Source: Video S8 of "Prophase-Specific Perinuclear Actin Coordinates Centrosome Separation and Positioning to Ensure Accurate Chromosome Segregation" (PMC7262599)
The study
The authors ask which forces set the position of the two centrosomes in human cells before nuclear envelope breakdown, testing motors, microtubules, actin and actin's link to the nuclear envelope.

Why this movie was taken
U2OS cdk1as cells transiently express GFP-FHOD1(1-339), a formin fragment used as a dominant negative against the nesprin-2G/FHOD1 link between nucleus and actin. Cells are held in G2 with 1NM-PP1 (Cdk1 inhibition). Left, "Congression" assay: the Eg5 kinesin inhibitor STLC is added to cells with already separated centrosomes. Right, "Separation" assay: cells were held in STLC, which is then washed out, 1NM-PP1 kept. These are assay names, not outcomes. White is SiR-tubulin (microtubules) by frame label and figure legend; the video caption instead says GFP-alpha-tubulin. No control cell is shown. Each panel has its own h:min clock, from 00:00 to 03:00 (left) and 01:30 (right) in the last usable frame. Scale bars 10 µm.

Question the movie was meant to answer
In cells expressing this fragment, how do the centrosomes move relative to each other and to the nucleus after Eg5 is inhibited (left) or released from inhibition (right)?

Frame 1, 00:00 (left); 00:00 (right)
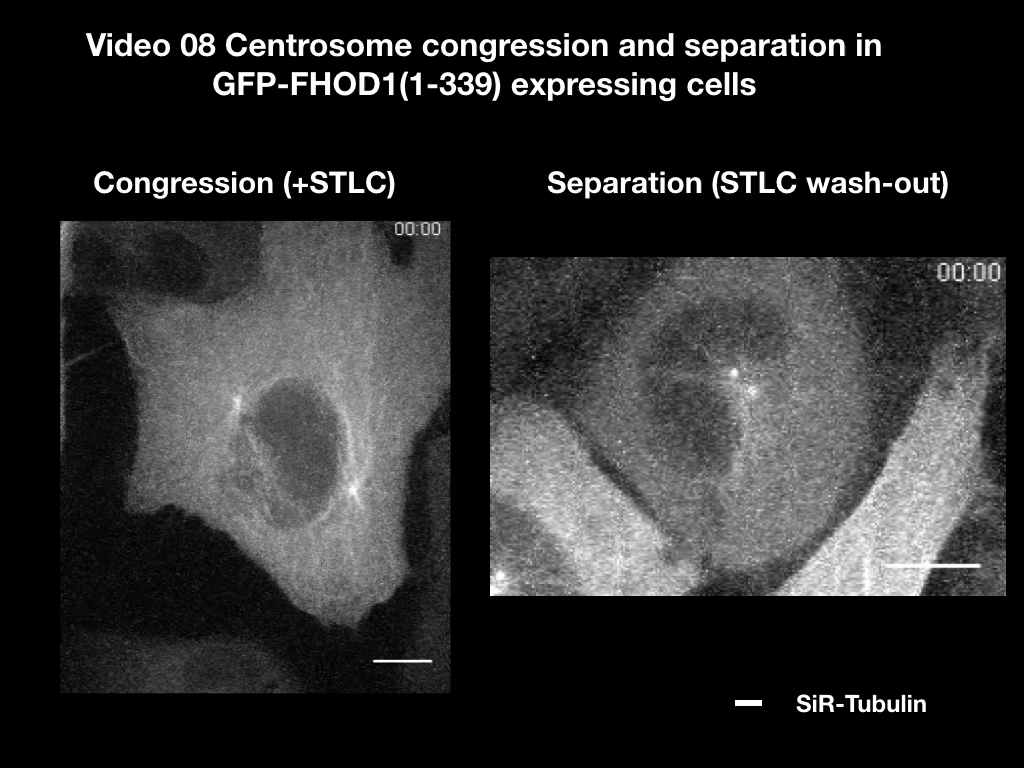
These human cells are held in late G2 by Cdk1 inhibition, with the nuclear envelope still intact and two centrosomes each nucleating microtubules. Eg5, a plus-end-directed tetrameric kinesin, slides antiparallel microtubules apart and so pushes centrosomes away from each other. Dynein, microtubule pulling and actin are candidates for opposing or guiding that push. Nesprin-2G crosses the outer nuclear membrane, and FHOD1 helps fasten it to actin cables; the FHOD1(1-339) fragment should occupy nesprin-2G without making that attachment. The experiment asks whether centrosomes still draw together once STLC blocks Eg5, and still part once Eg5 is released, when this link is weakened.

In the congression cell, the centrosomes have already separated to opposite sides of the nucleus, about 25 µm apart. Tubulin is concentrated at both as small asters, and microtubules curve along the nuclear edge from the lower one. A direct return would have to pass around, over or beneath the nucleus. That need not block it: in control cells of the same study, centrosomes lie within the nuclear outline and come together there, above or below the envelope. In the separation cell, the centrosomes are still a close pair, under 3 µm apart, beside an indentation of the tubulin-poor nucleus, as expected after Eg5 inhibition. Interphase-like diffuse tubulin and intact nuclear outlines fit the G2 hold. No movement can be judged yet.

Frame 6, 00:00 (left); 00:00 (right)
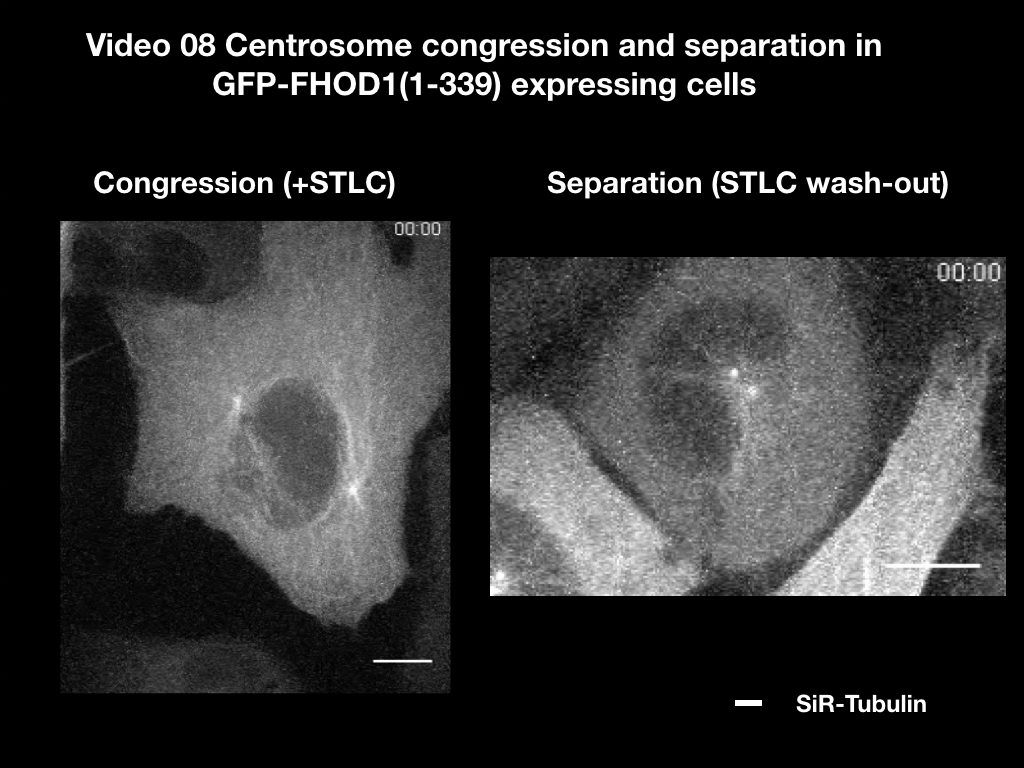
Neither cell has changed, because both clocks still read 00:00 and the movie is holding its first time point. No biological time has passed, so the unchanged centrosome positions do not show that they resist STLC on the left or fail to respond to its wash-out on the right. The congression cell still has its centrosomes on opposite sides of the nucleus, and the separation cell still has its close pair at the nuclear indentation.

One feature of the separation cell's starting state is worth adding: a faint line of tubulin runs from the pair across the tubulin-poor nuclear area, in line with the indentation. It is probably a microtubule bundle lying in a groove or fold of the nuclear surface, since the envelope should be intact in G2. If so, the pair starts out seated in a nuclear recess, which could influence the path the centrosomes take once Eg5 is active again.

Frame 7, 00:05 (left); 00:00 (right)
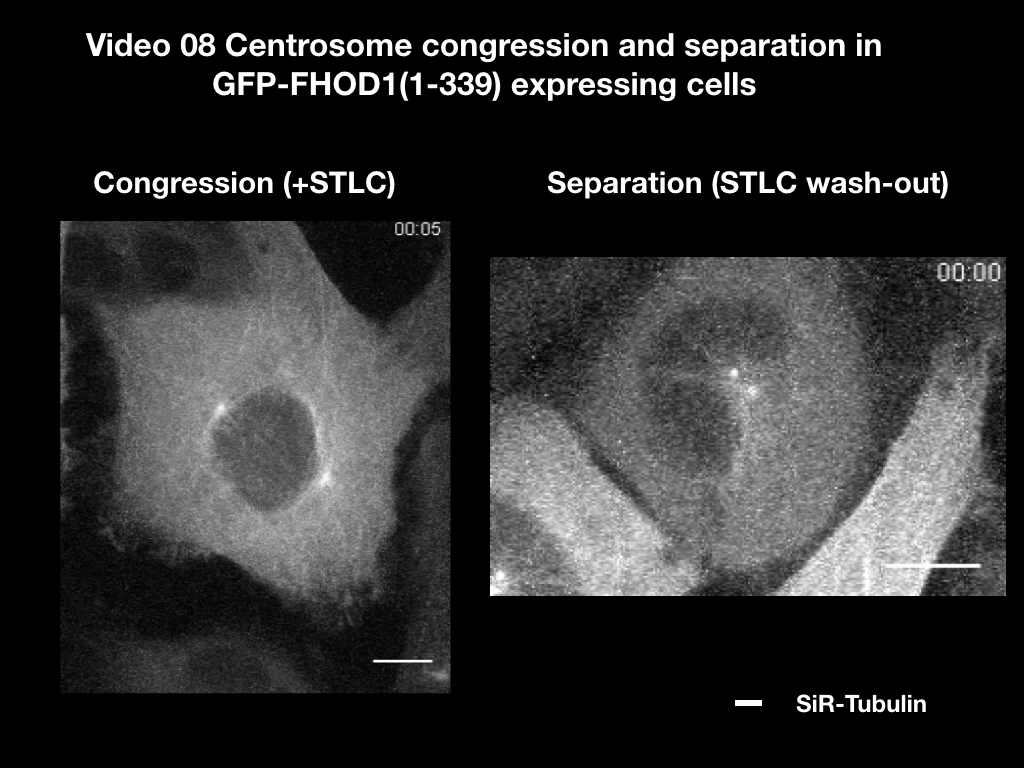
The congression cell's centrosomes move closer in the first five minutes on the left clock: their spacing falls from about 25.5 to 22 µm. They still flank the nucleus, with the line between them at nearly the same angle. Both shift the same way, with the nucleus, toward the side of the upper centrosome; the lower one travels about 5 µm and the upper about 3 µm, which makes the difference. Both asters now sit close against the nuclear rim, and tubulin still lines the nuclear edge between them. The nucleus itself looks rounder, and its lobed, folded side is no longer visible.

This approach could be early loss of Eg5's outward push, or both centrosomes could simply be following a nucleus that is changing shape. The cell margin also looks different, now fringed along its lower edge, and a gap has opened beside a neighbour. Such broad change in five minutes may partly reflect a different focal plane, so neither nuclear rounding nor the start of congression is secure yet.

The separation cell's clock remains at 00:00, so it offers no new evidence.

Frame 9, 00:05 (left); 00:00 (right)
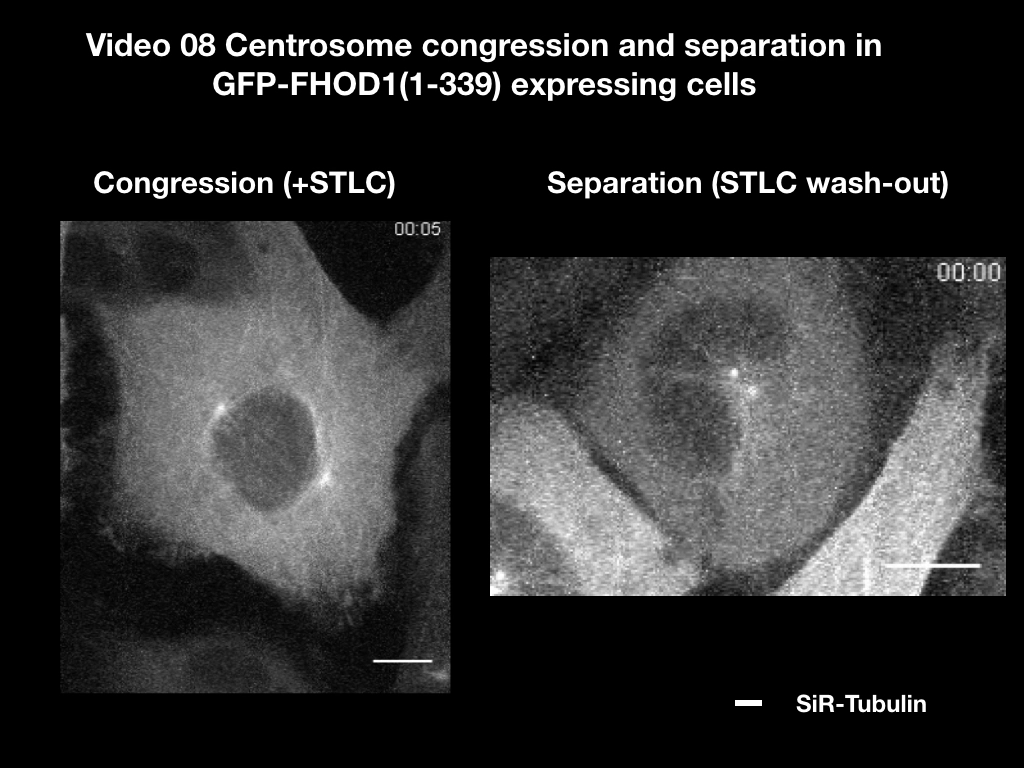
Neither cell has moved on: the clocks still read 00:05 and 00:00, so both centrosome pairs are unchanged because no biological time has passed. This says nothing about whether the congression centrosomes resist Eg5 inhibition or whether the separation pair fails to respond to its release.

The congression cell does show how its microtubules are arranged around the nucleus. The tubulin along the nuclear edge is uneven, with its strongest stretch running up one flank from the lower centrosome and only weaker signal beside the upper one. This is probably a set of microtubules bent along the envelope, and could mark a route around the nucleus if the centrosomes later approach. Fine, faint streaks across the tubulin-poor nuclear area are probably microtubules passing over or under an intact nucleus, though they are close to the noise. Neither feature shows which motor, if any, is pulling.

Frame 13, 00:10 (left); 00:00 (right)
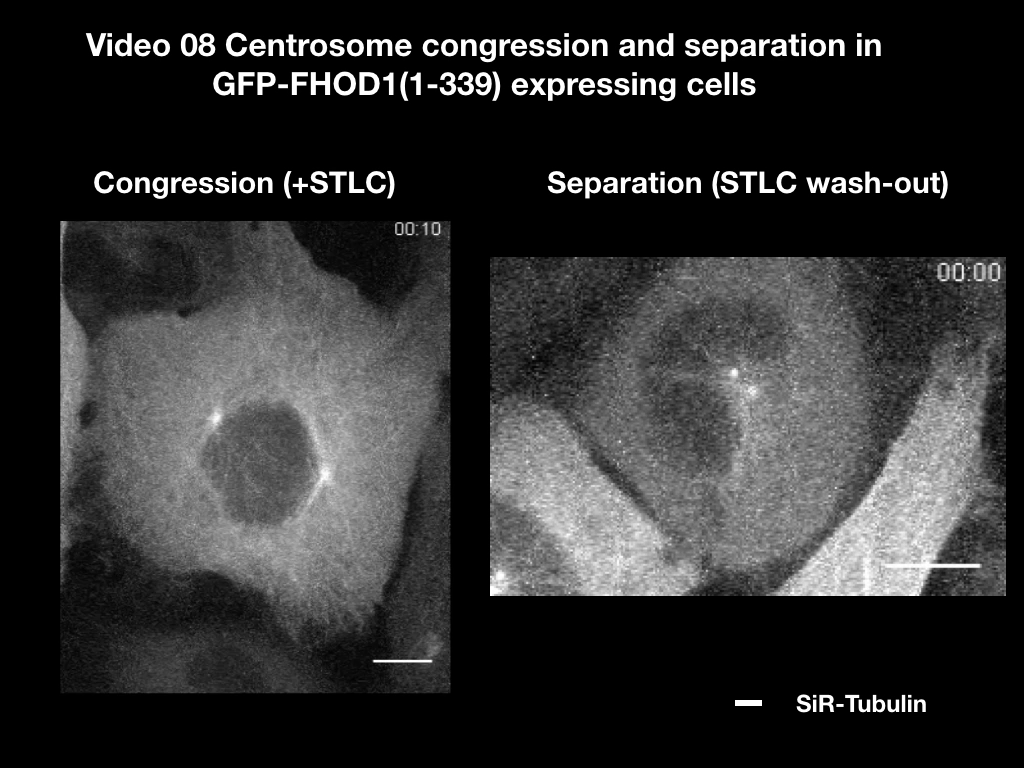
The congression cell's centrosomes now hold their spacing after the drop over the first five minutes: they are about 21.5 µm apart, within measurement error of the last time point. Their position relative to the nucleus has changed more. The nucleus has moved about 2.5 µm toward the lower cell edge while the lower centrosome has moved slightly the other way, so that centrosome now sits higher on the nuclear flank and both lie off the nuclear midline. This could be an early slide around the envelope, or the nucleus shifting and reshaping between the asters, and one interval cannot separate them.

Tubulin now forms two straight tracts from the lower centrosome along the nuclear edge, meeting at a corner in the nuclear outline. These are probably microtubule bundles pressed against the envelope and perhaps deforming it. The wider cell margin may partly reflect focus.

The separation cell's clock is still at 00:00.

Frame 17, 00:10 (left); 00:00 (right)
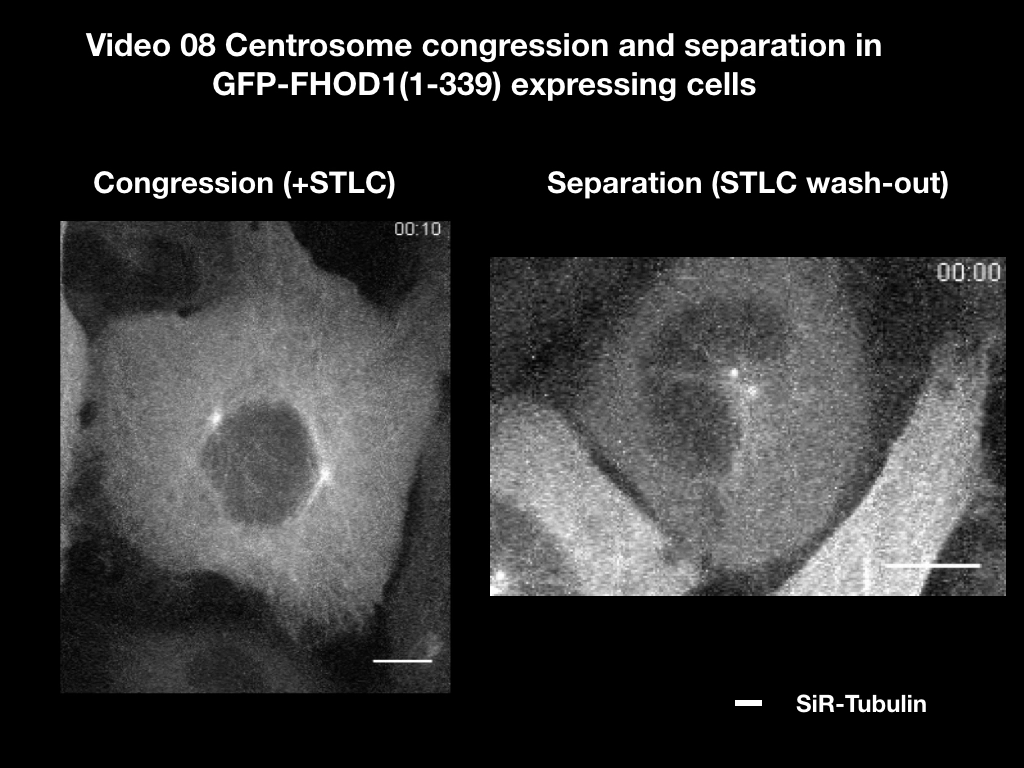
Neither cell has advanced, since the clocks still read 00:10 and 00:00, so the stationary centrosomes say nothing new about Eg5 inhibition or release.

The held time point does show the geometry facing the congression centrosomes. Because both lie off the nuclear midline, they are no longer exactly opposite each other: seen from the nuclear centre, they are roughly 145° apart by the shorter way round, over the upper side of the nucleus. One of the lower centrosome's two microtubule tracts runs along that shorter route, and the other leads the opposite way. If the centrosomes later close by sliding along the envelope, the shorter side is the likelier path, and motors could use the tract there. The tract on the longer side means that microtubule alignment alone does not predict the direction, and neither tract visibly connects the two asters.

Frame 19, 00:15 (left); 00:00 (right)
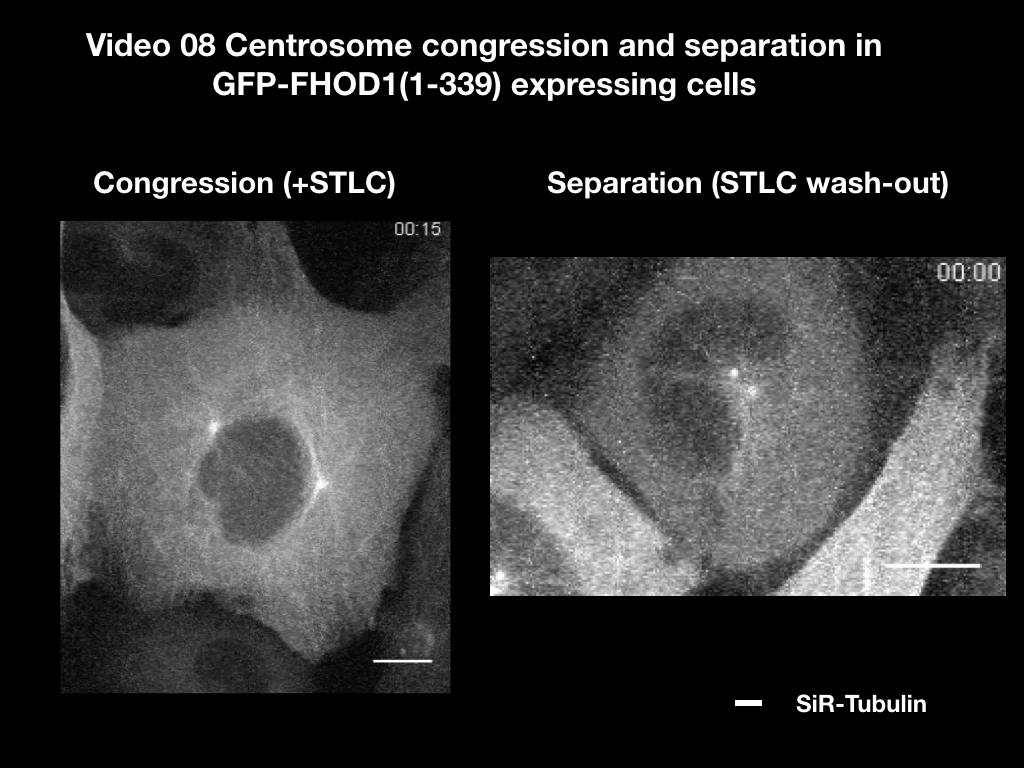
The congression cell's centrosomes are still not drawing together at 15 minutes, but the nucleus keeps slipping out from between them. They remain about 20.5 µm apart, while the nuclear centre has shifted roughly 3 µm toward the lower cell edge. Both asters moved about half as far in that direction, as did parts of the cell margin, so only about 1.5 µm is nuclear movement relative to the centrosomes. Seen from the nuclear centre, the pair is now about 130° apart by the shorter way, down from 145°. This probably reflects nuclear movement and reshaping rather than the asters travelling along the envelope.

The nuclear corner beside the lower centrosome has softened. Its two microtubule tracts now bow around the rim, with the aster slightly off the nuclear edge, so the nucleus may be pressing less against it. An indentation is visible on the opposite flank, so the rounding noted at 00:05 was transient or a matter of focal plane.

The separation cell's clock is still at 00:00.

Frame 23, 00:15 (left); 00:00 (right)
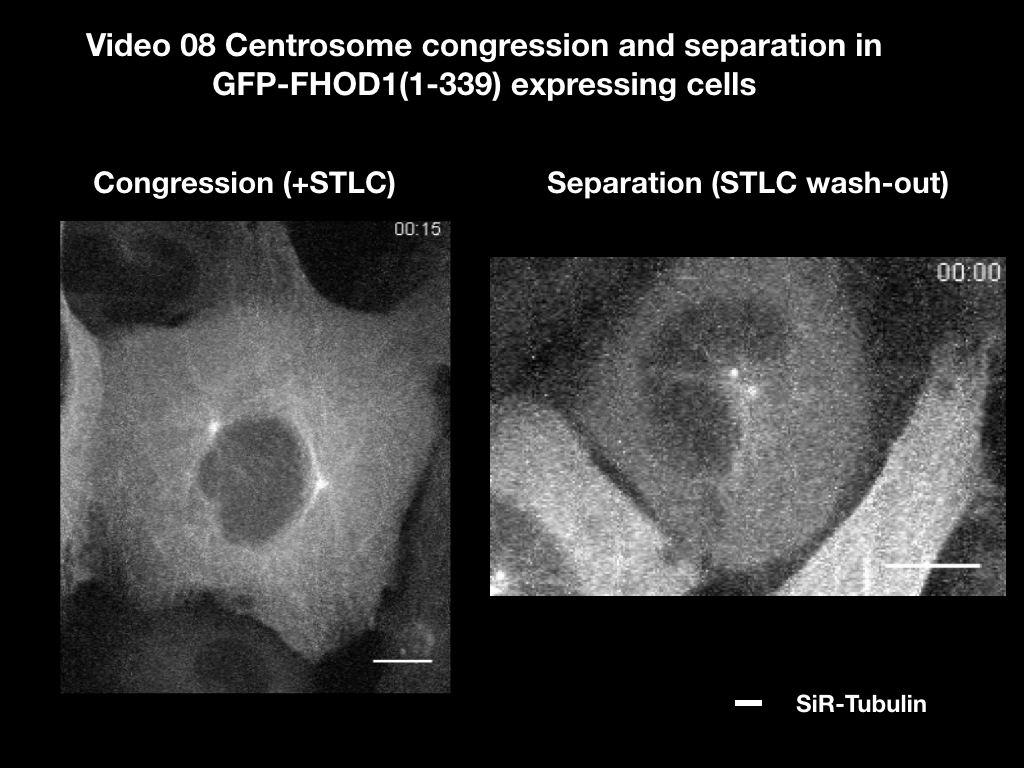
Neither cell has changed, because both clocks still read 00:15 and 00:00. The stationary centrosomes therefore add nothing about Eg5 inhibition or release.

The held time point does show that both congression centrosomes stay close to the nucleus even as it shifts. The upper one touches the nuclear rim, and the lower one is only about 1 to 1.5 µm off it, joined to it by its two bowed microtubule tracts. In other G2 human cells, including U2OS, dynein recruited to nuclear pores by BICD2 holds centrosomes near the envelope [PMC2850381], and CENP-F with NudE/EL provides a second pore-based route. These pore-based routes do not need the nesprin-2G/FHOD1 connection to actin, so the fragment could weaken actin coupling and still leave the asters tethered. The separation may not be complete, because in RPE-1 cells the complex that contains nesprins also helps load dynein on the envelope [PMC10791920]. A dynein tether is probable here, but dynein is not labelled, and a single plane cannot distinguish attachment from simple proximity.

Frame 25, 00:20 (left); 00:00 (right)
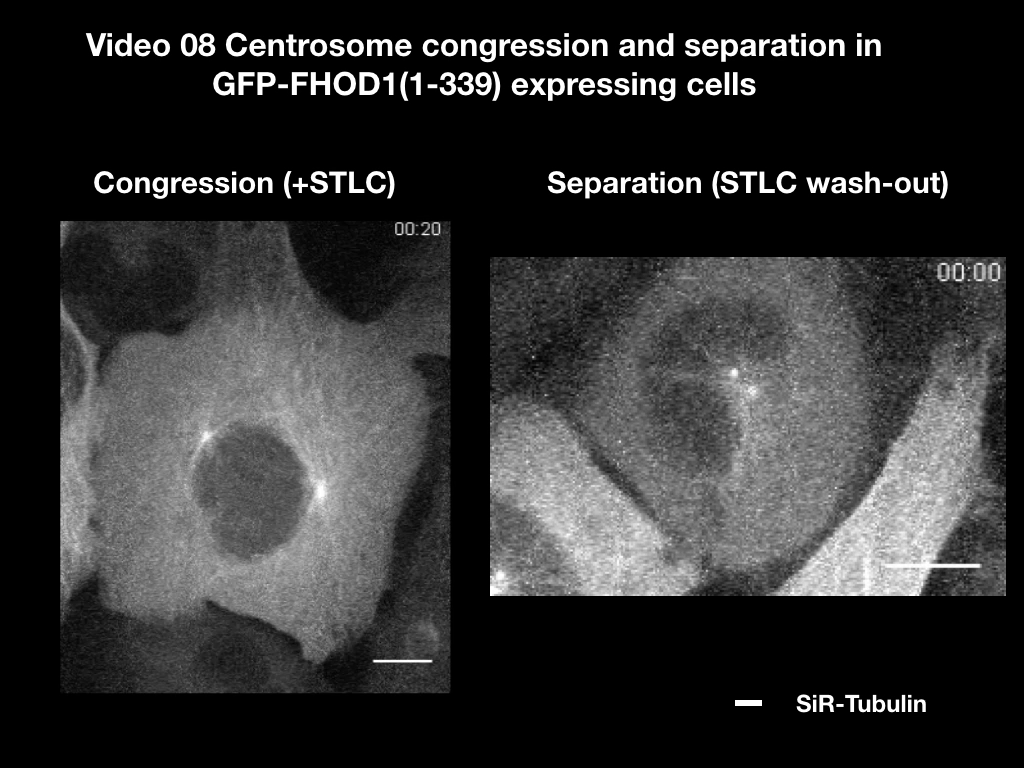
The congression cell's centrosomes still have not drawn together after 20 minutes in STLC. They are about 21.5 µm apart, against 20.5 µm before, a difference close to measurement error. The nucleus has moved about 2 µm further toward the lower cell edge, but this time it has not slipped out from between the asters. The upper centrosome travelled with it, keeping its place on the nuclear rim, while the lower one followed about 1 µm. Their angle across the nucleus remains near 130°.

This shared movement fits a tether between the upper centrosome and the envelope, probably dynein, though cytoplasm carrying both would look similar. The lower centrosome still stands slightly off the envelope.

The upper centrosome now has a distinct microtubule tract along the rim, leading away from the shorter route between the asters. The nuclear indentation is less evident, but a focus change may contribute to both differences.

The separation cell's clock is still at 00:00.

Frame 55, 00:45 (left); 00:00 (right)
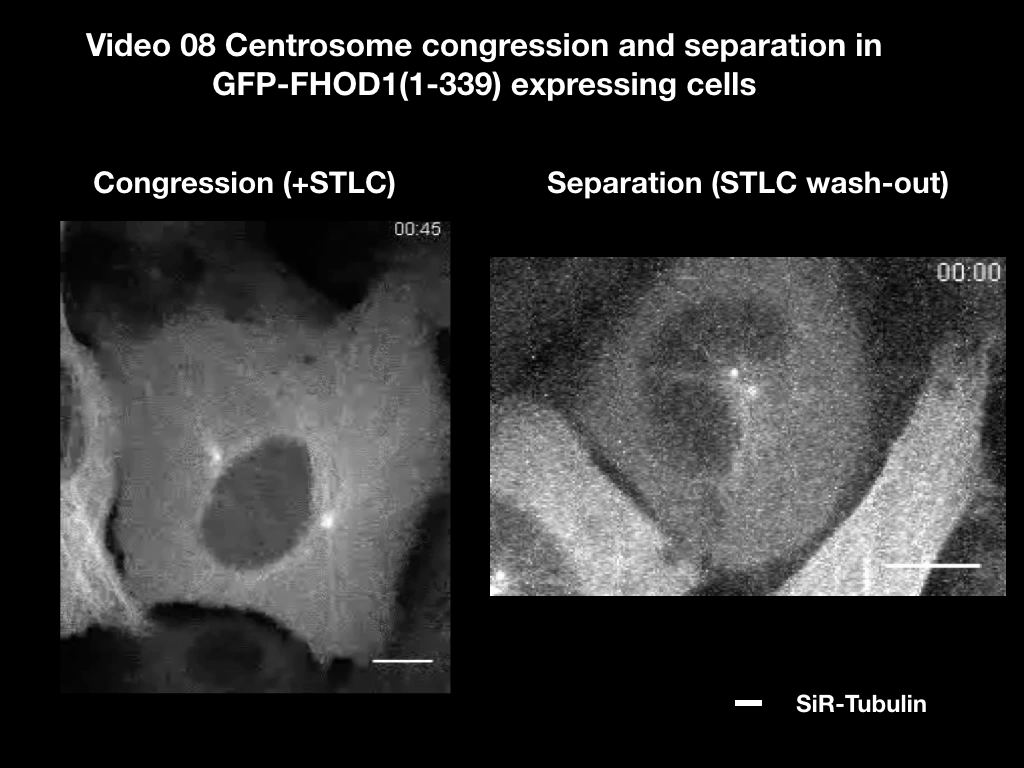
The congression cell holds its centrosomes apart 45 minutes after Eg5 inhibition: the spacing varies between about 21.5 and 23 µm with no net approach. Something is probably resisting collapse, or little inward force is acting; without a control cell in this movie, the fragment cannot be credited with this.

Both asters move toward the lower cell edge by about 4 to 5 µm, the nucleus by only about 2 to 3 µm. The lower aster shifts downward along the nuclear flank, mostly in the last five minutes, returning the pair to about 145° apart. The earlier narrowing to 130° was therefore not the start of congression by the shorter route.

The nucleus changes from round to oval, with its short axis now between the asters. In RPE-1 cells nearing mitosis, centrosomes take up the shortest nuclear axis, but U2OS cells usually fail to do so [PMC10791920], so this alignment may be chance. Microtubules running along the flattened flank by the lower aster might help press on the envelope, but a focal shift or nuclear rotation could also alter this outline.

The separation cell's clock remains at 00:00.

